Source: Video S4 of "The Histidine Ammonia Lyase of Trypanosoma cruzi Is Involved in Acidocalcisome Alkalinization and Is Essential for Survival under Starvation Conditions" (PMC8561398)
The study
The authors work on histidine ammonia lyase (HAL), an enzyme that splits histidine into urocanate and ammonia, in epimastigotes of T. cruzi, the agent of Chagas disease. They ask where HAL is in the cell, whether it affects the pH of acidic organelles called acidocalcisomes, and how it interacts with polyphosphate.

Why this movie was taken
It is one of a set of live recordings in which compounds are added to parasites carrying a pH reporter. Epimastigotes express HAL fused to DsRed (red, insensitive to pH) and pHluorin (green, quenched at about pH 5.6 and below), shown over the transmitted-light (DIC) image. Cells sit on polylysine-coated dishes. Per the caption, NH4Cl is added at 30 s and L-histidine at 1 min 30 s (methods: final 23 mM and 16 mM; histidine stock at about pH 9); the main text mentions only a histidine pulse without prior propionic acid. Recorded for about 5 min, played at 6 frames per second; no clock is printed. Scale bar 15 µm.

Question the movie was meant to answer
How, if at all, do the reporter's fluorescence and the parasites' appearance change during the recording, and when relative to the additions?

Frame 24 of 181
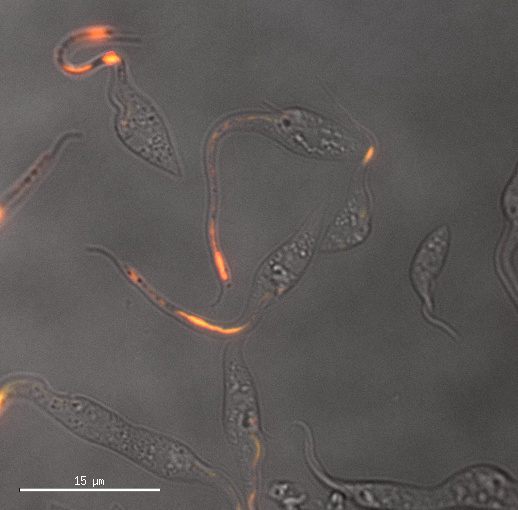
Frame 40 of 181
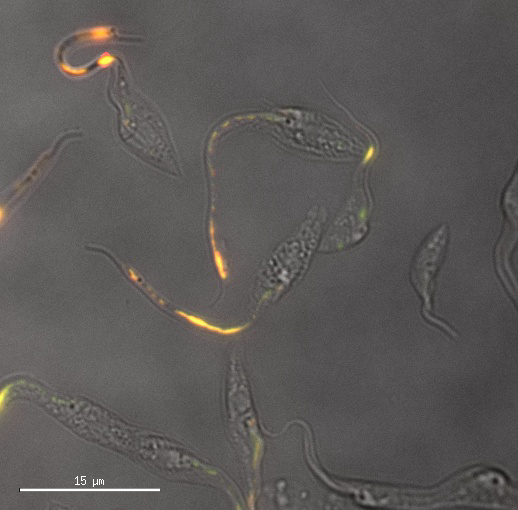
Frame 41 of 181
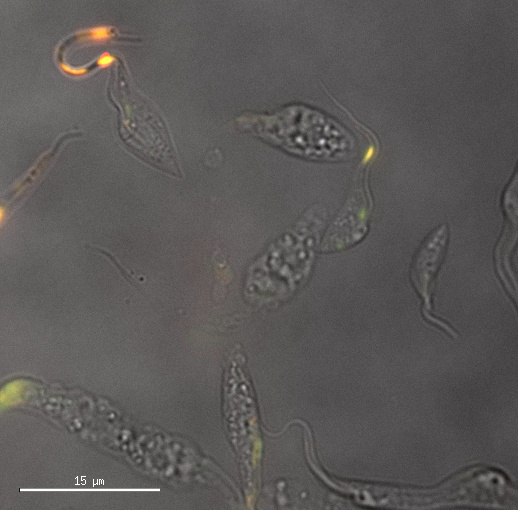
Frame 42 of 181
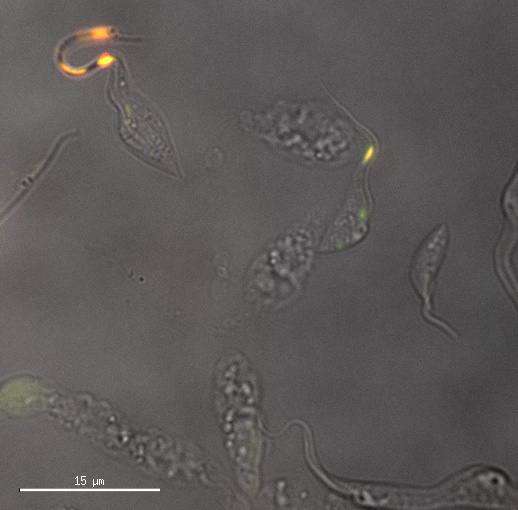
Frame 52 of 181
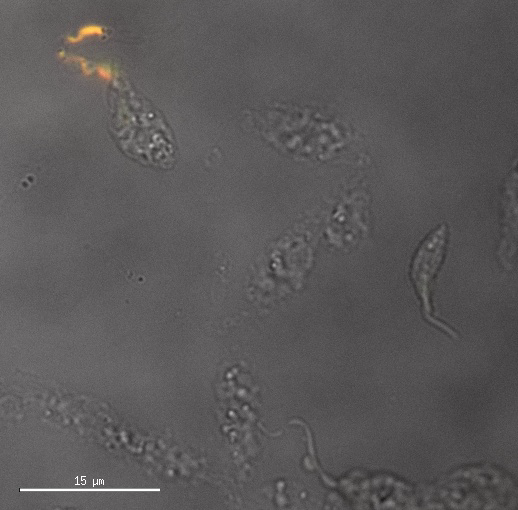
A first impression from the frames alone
Three-stage response: narrowing with pHluorin gain, then abrupt swelling, then lysis with loss of the HAL fusion. Seen: several bodies narrow and gain lengthwise ridges from about frame 33. pHluorin climbs from frame 34 to 40 with DsRed nearly steady. From frame 41 cells swell, vacuolate and lose most of the fusion. Established: permeant ammonia neutralises acidic compartments and is trapped there as ammonium, which can draw in water. Inference: alkalinisation precedes membrane failure and may cause it osmotically. Release of acidocalcisome calcium, base or polyphosphate products could also be the trigger. Companion recordings suggest such additions need not lyse cells this fast when propionic acid came first, so prior acid loading might protect.

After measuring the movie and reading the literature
Parasites brighten in the pH channel, then burst
In one recording, after the first chemical was added, the pH reporter brightened in all seven labelled parasites measured before they burst, and all ten parasites scored had burst or swollen before any sign of the second addition.

What could not be tested comes first. No supplied movie adds vehicle, salt, NH4Cl or histidine alone to unprimed cells, and there is no dye or calcium signal. The cause of the burst is therefore untested, and everything below is one recording.

The sequence itself is real. Cells keep their form for 32 frames. At frames 33-35 the field is disturbed, as at additions in the companion movies. Narrowing is partial: two of seven bodies lose about a fifth of their textured area, five show no clear loss, though ridges are plain in the lower-left cell. pHluorin then rises in seven of seven labelled cells, 1.8- to 2.4-fold against DsRed by frame 40, with DsRed within about 11%. Rupture follows: nine of ten scored bodies burst between frames 41 and 53, and the tenth swells at 82 but keeps its outline. Central flagella empty within one frame; the looped cell retains a residue.

Narrowing is probably not the start of death. It follows propionate in S1, reverses, and the cells live on; it is also visible in S2. A passing hypertonic bolus is the likely cause, by inference.

Alkalinisation before rupture is shown; alkalinisation as the cause is not. Cells rupture at different ratios. Much of the signal is flagellar or in deposits, so it does not report acidocalcisomes specifically. Well-mixed 23 mM ammonium is below the 100 mM that lyses red cells. In S3 green also rose in 23 of 23 regions at the captioned glutamate step, so the gain is not specific. S1 and S3 cells mostly survive histidine, but their rise over rest is smaller, about 1.2- to 1.4-fold, so they are weak counter-evidence. The idea that propionic acid protects is also weak: at least two S3 cells burst late, and S2 ends too soon to tell.

The paper already reports the burst. Its text blames a histidine pulse; its caption lists NH4Cl first. All ten bodies burst or swell before the frame 88-104 disturbance that probably marks the second addition. If the caption is right, histidine had not arrived. If the text is right, the caption is wrong. Pixels cannot decide. Two cells without detectable reporter also burst, so visible overexpression is not required, though they carry endogenous HAL. Clock time is uncertain: Fig. 4D implies about 2 s per frame in S1.

Verdict: observation confirmed, with narrowing limited to some cells; mechanism plausible but untested; burst already in the paper. What remains new is the order of events and the conflict between text and caption.

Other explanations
1. HAL-catalysed histidine breakdown kills (paper's text). For: holds if the first addition was histidine at pH about 9; endogenous HAL is in every cell. Against: the caption puts NH4Cl first; two cells without detectable reporter also burst; the brightest looped cell is late. 0.2.
2. Local overdose, hypertonic bolus or high pH near the pipette. For: disturbance and shrinkage at addition; staggered rupture. Against: S1 shrinkage recovered without lysis. Overlaps with the best reading. 0.35.
3. Fragile batch (PBS wash, ice, polylysine). For: one recording. Against: form stable for 32 frames. 0.15 as main cause.
4. Calcium or polyphosphate release: no readout, untested. 0.1.
5. Prior propionic acid protects: S1 fits; S3 has at least 2 late bursts; S2 stops too early; batch and compound differ. 0.2.
6. Drift, focus, bleaching or splice: rejected for the green gain and rupture; refraction while mixing may contribute to the apparent narrowing.

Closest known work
Nearest: PMC8561398 (source, opened), which reports the burst under the title 'Parasite burst after alkaline stress'. Left as new: only the order and timing of events, and the text-caption conflict. It also cites earlier work that NH4Cl alkalinises acidocalcisomes, with polyP hydrolysis and Ca2+ release.
PMC5770540 (opened, passages): T. cruzi ammonium transporter in acidic compartments; knockouts swell more in hyposmotic stress. No NH4Cl burst in the passages. Cites Rohloff 2006 and Li 2011 (hyperosmotic shrinkage), neither opened.
PMC11242273 (opened, passages): red cells swell and lyse above 100 mM NH4+; same principle, other cell, higher dose.
PMC12203737 (opened, passages): HAL-null T. cruzi; no acute burst found in the passages.

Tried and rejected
Edge-width segmentation failed; texture area replaced it and is semi-quantitative. Rupture at one fixed ratio: rejected (1.6- to 2.8-fold). S2 as proof that acid protects: rejected, too short. My earlier claim that S1 and S3 alkalinise 'at least as far' as S4: withdrawn, since over rest they rise less. Gain specific to ammonia or histidine: not safe, because of the S3 glutamate-step rise (0.38 to 0.71), which also contradicts the paper's statement of no change. Lysis following reporter level: no clear relation, not tested statistically. Searches found no T. cruzi NH4Cl lysis paper, in open titles and abstracts only.

